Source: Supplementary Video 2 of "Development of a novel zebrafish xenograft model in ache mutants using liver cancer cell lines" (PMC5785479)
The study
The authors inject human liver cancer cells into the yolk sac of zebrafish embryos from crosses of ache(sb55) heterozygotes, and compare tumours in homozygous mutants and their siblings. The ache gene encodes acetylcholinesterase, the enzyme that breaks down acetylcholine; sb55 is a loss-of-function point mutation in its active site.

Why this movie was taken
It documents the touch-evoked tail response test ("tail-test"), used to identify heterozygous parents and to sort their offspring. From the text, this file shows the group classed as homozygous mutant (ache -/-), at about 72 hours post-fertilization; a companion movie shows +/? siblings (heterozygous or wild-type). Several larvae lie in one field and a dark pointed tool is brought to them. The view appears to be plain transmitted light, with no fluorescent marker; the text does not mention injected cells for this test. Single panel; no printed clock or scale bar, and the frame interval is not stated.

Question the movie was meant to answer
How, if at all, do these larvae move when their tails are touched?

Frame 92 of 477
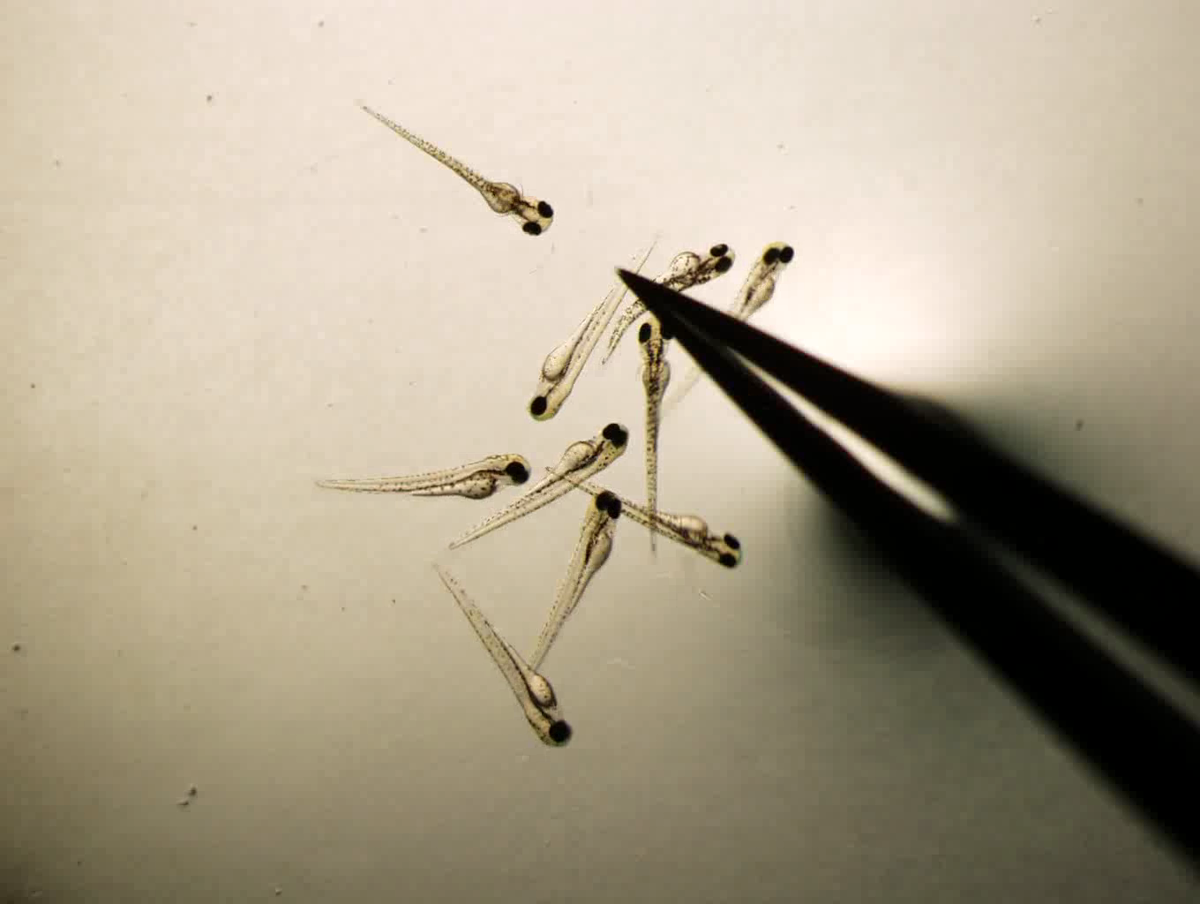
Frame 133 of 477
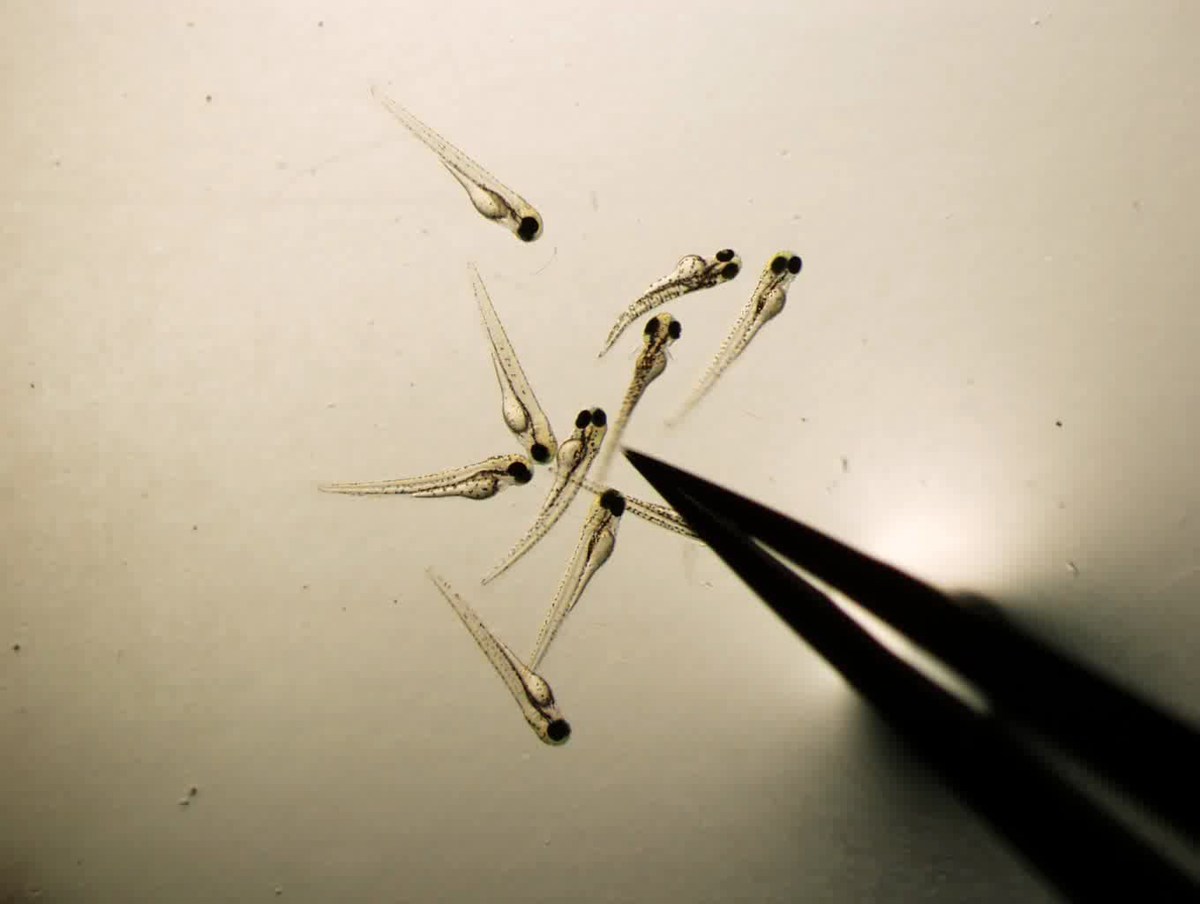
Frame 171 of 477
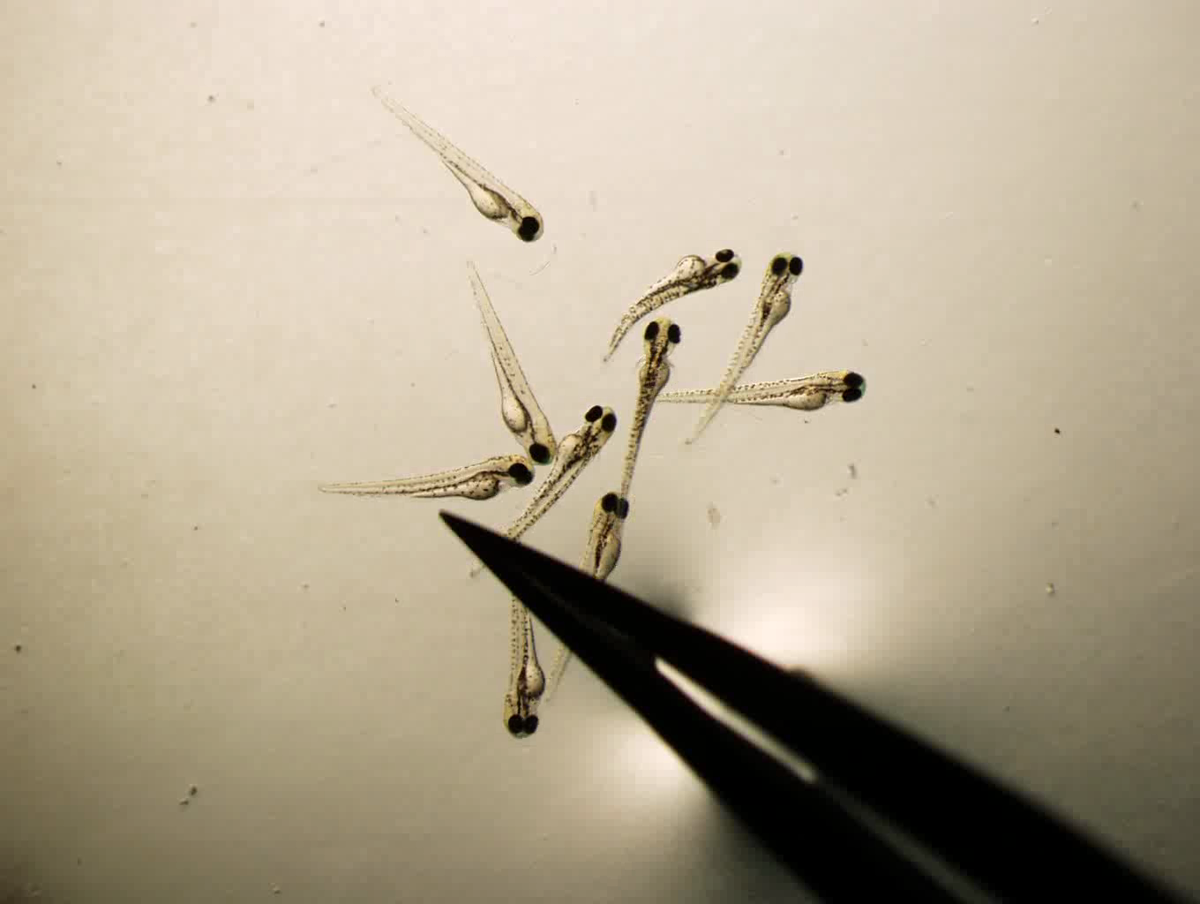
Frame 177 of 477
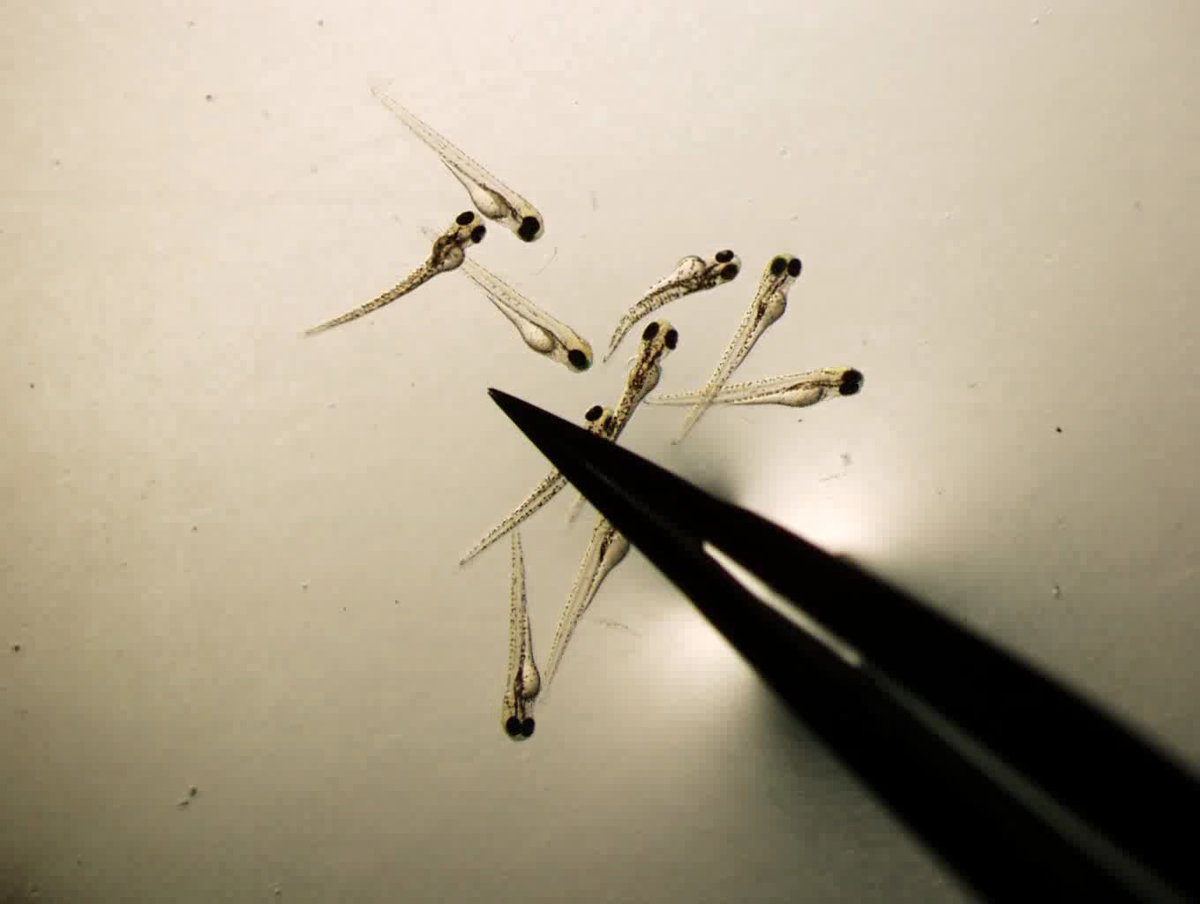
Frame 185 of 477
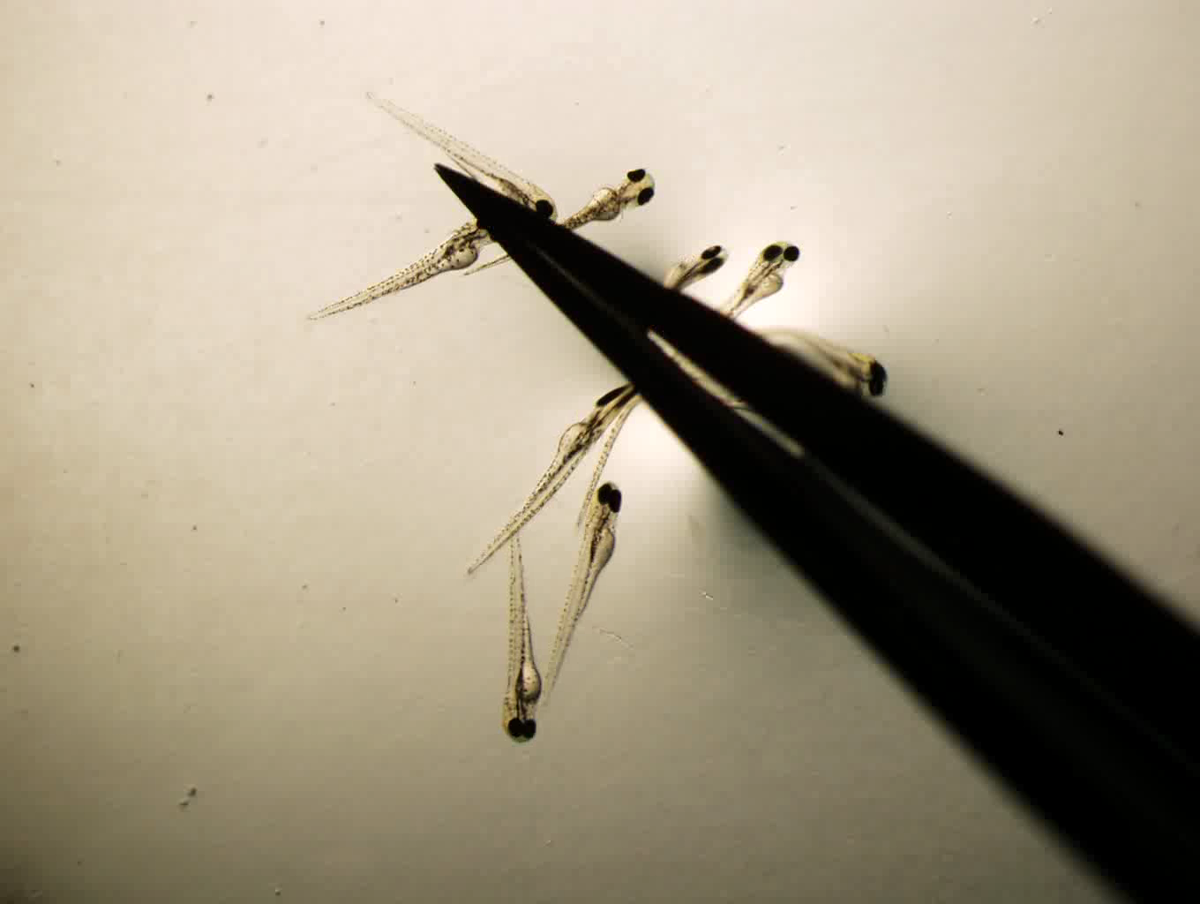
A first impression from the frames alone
One fast one-sided bend beside an almost still tool, without the opposite bend. Seen (frame-by-frame notes; the sheets show the poses before and after): near frame 144 the lowest larva blurs into a wide one-sided tail sweep while the forceps stay sharp about half a body length away. It stops with its head almost in place. Established: a touch escape needs a first bend followed by alternating left and right contractions. Inference: some motor output and trunk muscle may survive, so the failure could lie in repeating or alternating contractions, not in total paralysis. The trigger might be the neighbour's tail, pressed by the tool, acting as a gentle touch; it could also be spontaneous, or the neighbour's tail could have recoiled and flicked the larva.

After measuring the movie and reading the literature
A "paralysed" mutant larva flicks hard once
One of ten zebrafish larvae in a group sorted as paralysed, for lack of the enzyme that clears acetylcholine, whips its tail through a deep bend once and stays in place, with no forceps contact visible; the video is too slow to say what set it off or whether an opposite bend was missing, and the first clear frame shows a curve the other way.

What cannot be tested comes first. The frame before the flick is a copy, the paper's printed times imply roughly eight frames per second, and there is no genotype, nerve or muscle recording. Cause and mechanism therefore stay open, and the count is one event in one of ten larvae.

Larvae lacking acetylcholinesterase are said to be paralysed at about three days, "not able to contract their tail muscles". At frame 144 the lowest larva, lying straight on its side with a neighbour's tail across its belly, blurs into a wide fan to the upper right. Its texture score falls from about 10 to 5.7 and recovers, while the one usable control larva stays at 9. The head ends about 0.07 body lengths away, the axis has turned about 12 degrees, and the body has rolled. Siblings swim off within a frame or two.

Was it pushed? The forceps tip lies about half a body length from the trunk and clear of the fan. The larva held no bend that could spring back, and its tail swung towards the neighbour rather than away. I infer muscle contraction (about 75%). Against this, the neighbour's tail shifted first, the neighbour itself turned and rolled, and the tool and a third tail moved in the unseen interval. Traces within frame 144 do not settle the order. Touch by the neighbour's tail is a plausible trigger, no better than even.

The first reader's main idea, one bend without its opposite, is not supported. An escape's bends fit within one or two frames here. The first sharp frame afterwards, 145, is bowed about 9 px to the side opposite the sweep, against -1 to -3 px before, and straightens by 148. This may be a contraction or elastic overshoot: the same larva shows a smaller fading bow at 156-158, after the tool was at its tail.

The paper does not report the flick. Supplementary Figure 3 b', captioned as larvae that could not move, matches frame 145. The nearest paper opened describes homozygous sb55 embryos as severely impaired in motility (PMC3242778); another reports lack of motor activity at 72 hours (PMC4607786); other synaptic mutants stop after a few bends (PMC4408355). Residual movement near the onset of paralysis is unsurprising, and a mis-sorted or late larva is possible.

In short: a real flick, probably active, seen once. It qualifies the word "paralysed" for one larva and does not locate the defect. High-speed video of isolated, genotyped larvae would settle it.

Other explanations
1. Passive flick: dragged or struck by the neighbour's tail (about 15%). For: the neighbour moves first and in the same interval. Against: no stored bend; tail swings towards the neighbour; deep curl far from the contact.
2. Unseen tool touch or water movement (about 10%). For: frame 143 is lost, and the tool and third tail both moved between 142 and 144. Against: about 75 px between tool and nearest swept position; tip only about 20 px displaced.
3. If active, a spontaneous contraction or response to dish vibration, or to the neighbour's own movement, rather than its touch (about 40% as trigger). Untouched siblings also leave soon after one is touched.
4. If active, a mis-sorted +/? larva, or one not yet fully paralysed (about 25%). Sorting was by behaviour near the age when paralysis sets in; no per-larva genotype is given. Against mis-sorting: it does not swim away under repeated handling.
5. The +9 px bow is elastic overshoot or body roll, not an opposite contraction (about 50%). Eyes look similarly rolled in 146-149 while the bow fades, so roll alone is less likely.

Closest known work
Nearest: PMC3242778 (passages read): homozygous ache sb55 embryos 'show severe impairment of motility', which leaves room for residual movement. What is left as new: one visible in-place flick, in a larva sorted as paralysed at about 72 hpf.
- PMC5785479 (source; passages read): initial motility, then paralysis with no tail contraction; no flick reported.
- PMC4607786 (passages read): homozygotes removed at 72 hpf by morphology and 'lack of motor activity'.
- PMC4408355 (review; passages read): twitch once (rapsyn) responds to touch but stops after a few tail bends; twister has prolonged contraction. Same kind of brief or failing movement, other genes.
The original ache mutant paper (reference 25 of the source) was not opened and may describe residual movement.

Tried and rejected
- Two automatic searches for other tool-free flicks flagged nearly everything (284 frames; 818 hits) because of tool shadow, exposure and jitter; they cannot tell whether the flick is unique.
- Heartbeat as a clock: no usable rhythm.
- First midline fit merged the neighbour in 141-142; repeated with a masked corridor. In a check, frame 142 still shows a local +6.5 to +6.9 px near the yolk, where the neighbour touches.
- Ordering of neighbour and larva from traces within frame 144: mixed, so dropped as evidence.
- Two of three texture control boxes were crossed by tool or neighbours; one control line (bottom-right) in a check was unusable.
- Blurs at 154-155 and 172-173 and the jump at 177-178: tool too close to call active. In 156-158 the same larva also shows a bow of about -6 fading to about -2 px, after the tool was at its tail; so a fading bow alone does not prove muscle activity.

